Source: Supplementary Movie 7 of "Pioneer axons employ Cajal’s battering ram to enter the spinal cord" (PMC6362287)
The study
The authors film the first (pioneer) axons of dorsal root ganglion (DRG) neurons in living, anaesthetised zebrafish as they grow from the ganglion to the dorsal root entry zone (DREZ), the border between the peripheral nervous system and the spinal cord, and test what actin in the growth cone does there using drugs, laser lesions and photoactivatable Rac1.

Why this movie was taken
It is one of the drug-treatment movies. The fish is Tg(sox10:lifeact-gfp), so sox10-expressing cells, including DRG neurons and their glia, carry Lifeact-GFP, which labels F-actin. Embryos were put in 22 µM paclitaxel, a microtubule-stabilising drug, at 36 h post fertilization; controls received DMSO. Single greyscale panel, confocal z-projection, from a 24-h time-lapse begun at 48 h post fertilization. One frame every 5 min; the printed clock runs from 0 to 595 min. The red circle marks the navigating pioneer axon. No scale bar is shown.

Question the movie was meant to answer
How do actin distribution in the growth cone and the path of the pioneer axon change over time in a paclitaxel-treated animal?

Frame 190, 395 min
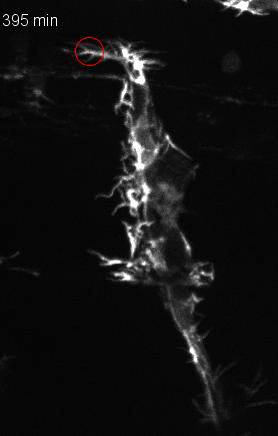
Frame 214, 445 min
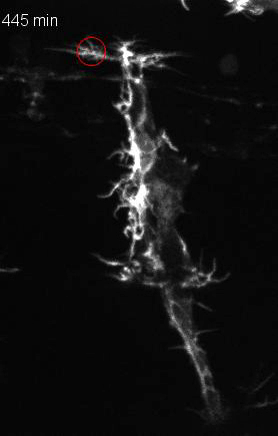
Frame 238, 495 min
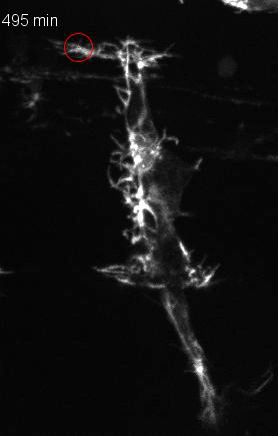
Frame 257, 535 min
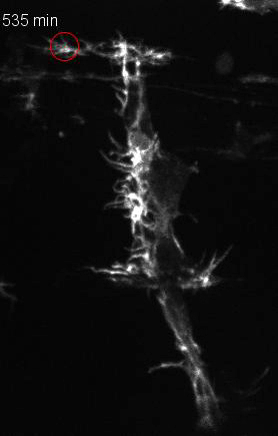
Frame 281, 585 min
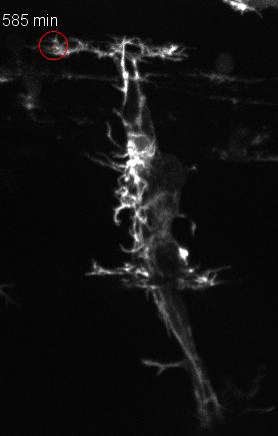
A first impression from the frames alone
The T may be built by two separate axons, one per arm. Seen: two roughly parallel strands reach the neck from about 490 min to the end. One comes up the column edge; the other tapers from the oval cell body. The first arm grows from the original core, whereas the opposite arm appears as the neighbouring process's nodes fuse and spread to the neck at 375-445 min. Established: a DRG axon normally bifurcates inside the cord. Inference: a follower may have used the pioneer's site and turned the other way, giving a false bifurcation. If so, T-shape is a weak sign of branching by one axon, and the pioneer itself may have only one arm here. Glial identity for the second process also remains possible.

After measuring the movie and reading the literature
Twin strands may be one split axon
In one drug-treated fish two parallel strands lead to the T, but both are there from the first frame and early on they meet at one bright spot on a cell tip, so a single split axon is a somewhat better guess than two axons turning opposite ways; the movie cannot settle it.

The test that would decide this, labelling one cell or following each strand in depth, cannot be run on a one-colour projection of one animal. What follows is therefore a weighing of readings.

A sensory neuron of the dorsal root ganglion normally sends one process into the spinal cord, where it divides into a T. In this paclitaxel-treated fish the first reader saw two strands below the T and proposed two neurons, one per arm.

The two strands are there, at least two peaks in 120 of 120 images from 0 to 595 min, not from 490 min. The left arm leaves the circled growth cone at about 240-255 min. The right limb swells at 355-400 min, sprouts beside the swelling, and a lasting right arm rises from about 420 min. That favours the first reader. But right-pointing filopodia had already come and gone level with the circled core, so the source of the right arm is unclear.

The early images weaken the two-neuron reading. From 0 to 70 min the circled limb connects better to a bright node on the oval cell's apex, where the right limb also starts, in 9-11 of 15 images, and better to the column edge in none, under all 18 settings tried. Both tips exist at the start, so the second is not a late follower. This evidence is limited. Over the whole movie 75-87 of 120 images favour neither route, and without smoothing the column route leads at 250-345 min, 4-5 against 1-2 of 20 images.

No other movie I could count repeats the twin root: 0 of 2, Movies 2 and 3, both with arms appearing one after the other on one shaft. Three more were too dim or crowded. The paper's own paclitaxel still series shows one shaft, and its paclitaxel supplement counts no strands. The source states that the ganglion has one neuron at 48 hpf, shows single labelled neurons making both arms, and mentions spare neurites. It scores entry by bifurcation. Another study films neurons being added between 44 and 52 hpf, so a second neuron is possible.

I commit to one neuron with a split process, at only 45%; a glial strand is 26%, two neurons 22%, chance overlap 7%. Membrane continuity, neuronal identity and arm ownership are inferred; any effect of paclitaxel is untested. What is new is small: one ganglion with a twin-stranded root, a caution about reading T shapes.

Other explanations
(a) Two neurons, one per arm (about 22%). FOR: two strands persist; the lasting right arm rises beside the swollen right limb at 390-450 min; the column link is as good as the node link in most later images; ganglia gain neurons between 44 and 52 hpf (PMC3438120). AGAINST: the column route wins in 0 of 15 images at 0-70 min; both tips are present at 0 min, so a late follower is unlikely; the source states one neuron per ganglion at 48 hpf, a statement a check weakens.

(b) One strand is a glial or other sox10 cell process and the neuron makes both arms (about 26%). FOR: sox10 labels glia; the column-edge strand bristles with filopodia and changes its links. AGAINST: in the source, glia reach the entry zone about 146 min after the axon (n = 9 DRG), while both strands lie near the T at 0-60 min. Not tested under paclitaxel.

(c) Chance overlap of unrelated processes at the node (about 7%). FOR: no z data. AGAINST: the node route leads in 9-11 of 15 early images, and the strands stay side by side for 595 min.

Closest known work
Nearest: PMC6362287 (the source; opened). Same line, same T; photoconverted and mosaic single neurons make both arms, and a spare neurite is mentioned. Left as new: only that in one paclitaxel-treated ganglion the process below the T is two strands for the whole 595 min.

PMC3438120 (opened, passages): zebrafish ganglia hold one neuron at 44 hpf and several after 474 min of filming. Same age; differs in following cell bodies, not central axons.

PMC11333043 (opened, passages): single mouse DRG axons in the entry zone, bifurcated and not yet bifurcated, most two-branched by E12.5. Differs: mouse, fixed, no T shared by two axons.

PMC5397050 (opened; only one methods passage came back): pioneer entry and ensheathment by its abstract.

PMC3765653, PMC5809486 (abstracts only): cGMP signalling is needed for sensory bifurcation. PMC6996490, PMC9207214 (abstracts only): the same entry system in regeneration and with oligodendrocyte-lineage cells.

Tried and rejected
Late connectivity as a test of arm ownership: rejected; a fibre crosses both strands at y~78, and node connectivity after 450 min falls from 88 to 48 when that bridge is blocked. Connectivity over the whole movie as proof of one root: rejected; 75-87 of 120 images favour neither. Total signal right of the neck as an arm measure: rejected; early filopodia of the right limb fill the same box. File frames as samples: rejected, duplicates. Strands arriving at 490 min: rejected. Movies 1, 5 and 8 as strand-count controls: too dim or crowded. Movie 6 not opened (limit of five). Cannot be run: single-cell labelling, z sections, a neuronal marker, or another paclitaxel movie.

